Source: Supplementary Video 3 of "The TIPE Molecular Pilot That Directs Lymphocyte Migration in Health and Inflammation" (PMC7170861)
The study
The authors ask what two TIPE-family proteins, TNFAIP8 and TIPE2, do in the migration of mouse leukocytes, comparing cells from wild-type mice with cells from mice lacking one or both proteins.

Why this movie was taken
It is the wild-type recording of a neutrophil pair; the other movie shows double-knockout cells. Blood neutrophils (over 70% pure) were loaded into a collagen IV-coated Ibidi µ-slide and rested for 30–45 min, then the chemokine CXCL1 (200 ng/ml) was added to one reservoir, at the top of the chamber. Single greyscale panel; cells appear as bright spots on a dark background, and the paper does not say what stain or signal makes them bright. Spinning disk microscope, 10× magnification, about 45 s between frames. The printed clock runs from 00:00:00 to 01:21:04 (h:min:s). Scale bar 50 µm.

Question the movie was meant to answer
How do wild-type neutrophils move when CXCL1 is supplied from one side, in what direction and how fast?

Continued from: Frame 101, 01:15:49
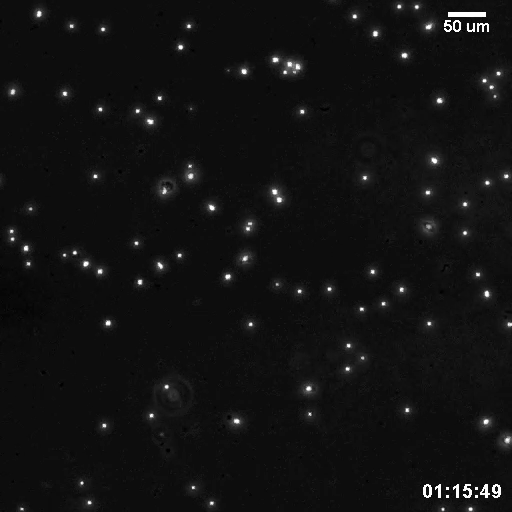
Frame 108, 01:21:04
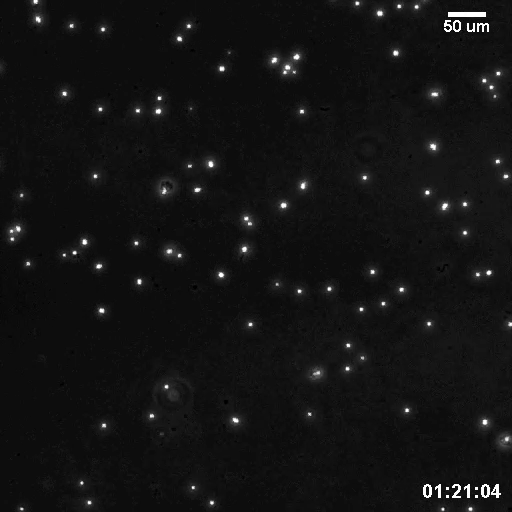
The wild-type neutrophils finish the recording still crawling mainly toward the CXCL1 reservoir. Several gain 27–33 µm in 5.25 min (about 5–6 µm/min), somewhat below earlier peaks but near the usual range for the better climbers. Crawling speed has not run down. The climb is less easy to interpret: bright cells average about 2.7 µm/min toward the source, while small, non-persistent bodies still rise at 3–4, so slow carriage and chemotaxis cannot be separated in this record, and it cannot say what TNFAIP8 or TIPE2 contributes.

A touching mid-field pair splits: one member climbs obliquely about 36 µm, while the other rises briefly, then retreats about 25 µm. Steering is still noisier than motility. Several climbers arrive beside static cells, including one that slows sharply in the last 2 min, so obstruction or brief adhesion may limit progress. At the group near the reservoir, one cell climbs off about 13 µm while the others remain, showing little sustained recruitment.

The only clear mover in the lower third, probably the former sideways runner, climbs about 23 µm; its heading has changed again.

The tiny spot rises about 23 µm as its neighbour crosses sideways beneath it, once more moving with the common drift rather than with any cell.

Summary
Mouse neutrophils, known to sense CXCL1 mainly through CXCR2, are thought to build an actin-driven front toward higher chemokine while myosin contracts the rear. Neither fronts nor signalling were resolved here, only cell paths. Bright cells crawled from the first frames, probably already polarised, with a typical path speed near 6 µm/min (most between 3 and 8) that did not fall by 01:21:04; the best steady runs reached about 11 µm/min. Their mean climb toward the reservoir was only about 2.4 µm/min, because paths wandered: about eight cells retreated between 00:24 and 00:28, and sideways runs recurred, notably around 00:55.

A second process runs beside the crawling. Small cells and tiny spots rose throughout at about 2–4 µm/min with no persistence between steps, as unattached bodies would in a slow flow toward the reservoir. By 00:49 the lowest fifth held only stationary cells, and the lower third fell from roughly 36 spots to 20, as crawlers and drifting bodies left upward and few replaced them. Many movers met stationary cells, paused or skirted them, and usually left; the tight trio of 00:55 broke up within 90 s.

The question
Wild-type neutrophils move mainly toward the CXCL1 side, with frequent detours and a minority of retreats; over 90% of tracked bright movers end nearer the source. Speed is answered well: about 6 µm/min along the path, 2.4 µm/min of net climb. In another assay, mouse neutrophils advanced about 7.4 µm/min, falling to a quarter with a CXCR2 inhibitor (PMC9154114).

Direction is clear, its cause is not. Stationary cells exclude stage drift, and the bright cells' persistent, varied headings show real crawling. But the passive bodies rise as fast as the neutrophils' average climb, and both fan outward similarly near the two sides, so flow may supply some or much of the bias. In the double-knockout companion movie, crawlers are motile (about 5 µm/min) with almost no net climb (about 0.2 µm/min), but its small bodies also fail to rise. The two recordings thus differ in drift as well as genotype, and cannot by themselves assign the difference to TNFAIP8 and TIPE2.

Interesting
First, tiny spots and some small cells climb too. One tiny spot rose roughly 240 µm over the movie; a different one rose for over half an hour about 25 µm from a small cell that shared its drift. Random steps on a steady rise make passive carriage likelier than motile fragments, though identity is unknown. Inert beads in the same chamber, or equal CXCL1 in both reservoirs, would measure the flow directly.

Second, many small cells never move, while most crawlers are larger and brighter. These could be contaminating leukocytes, unspread or dying neutrophils. The difference is clear for attached, still cells. Ly6G, CXCR2 and viability staining after imaging would separate these possibilities.

Third, neutrophils repeatedly stop beside stationary cells, then leave. Obstruction, brief adhesion, short-range LTB4 attraction or chance could explain this; I am unsure. Compare encounter rates and dwell times with simulated paths, then block LTB4 receptors or integrins, or substitute inert beads.

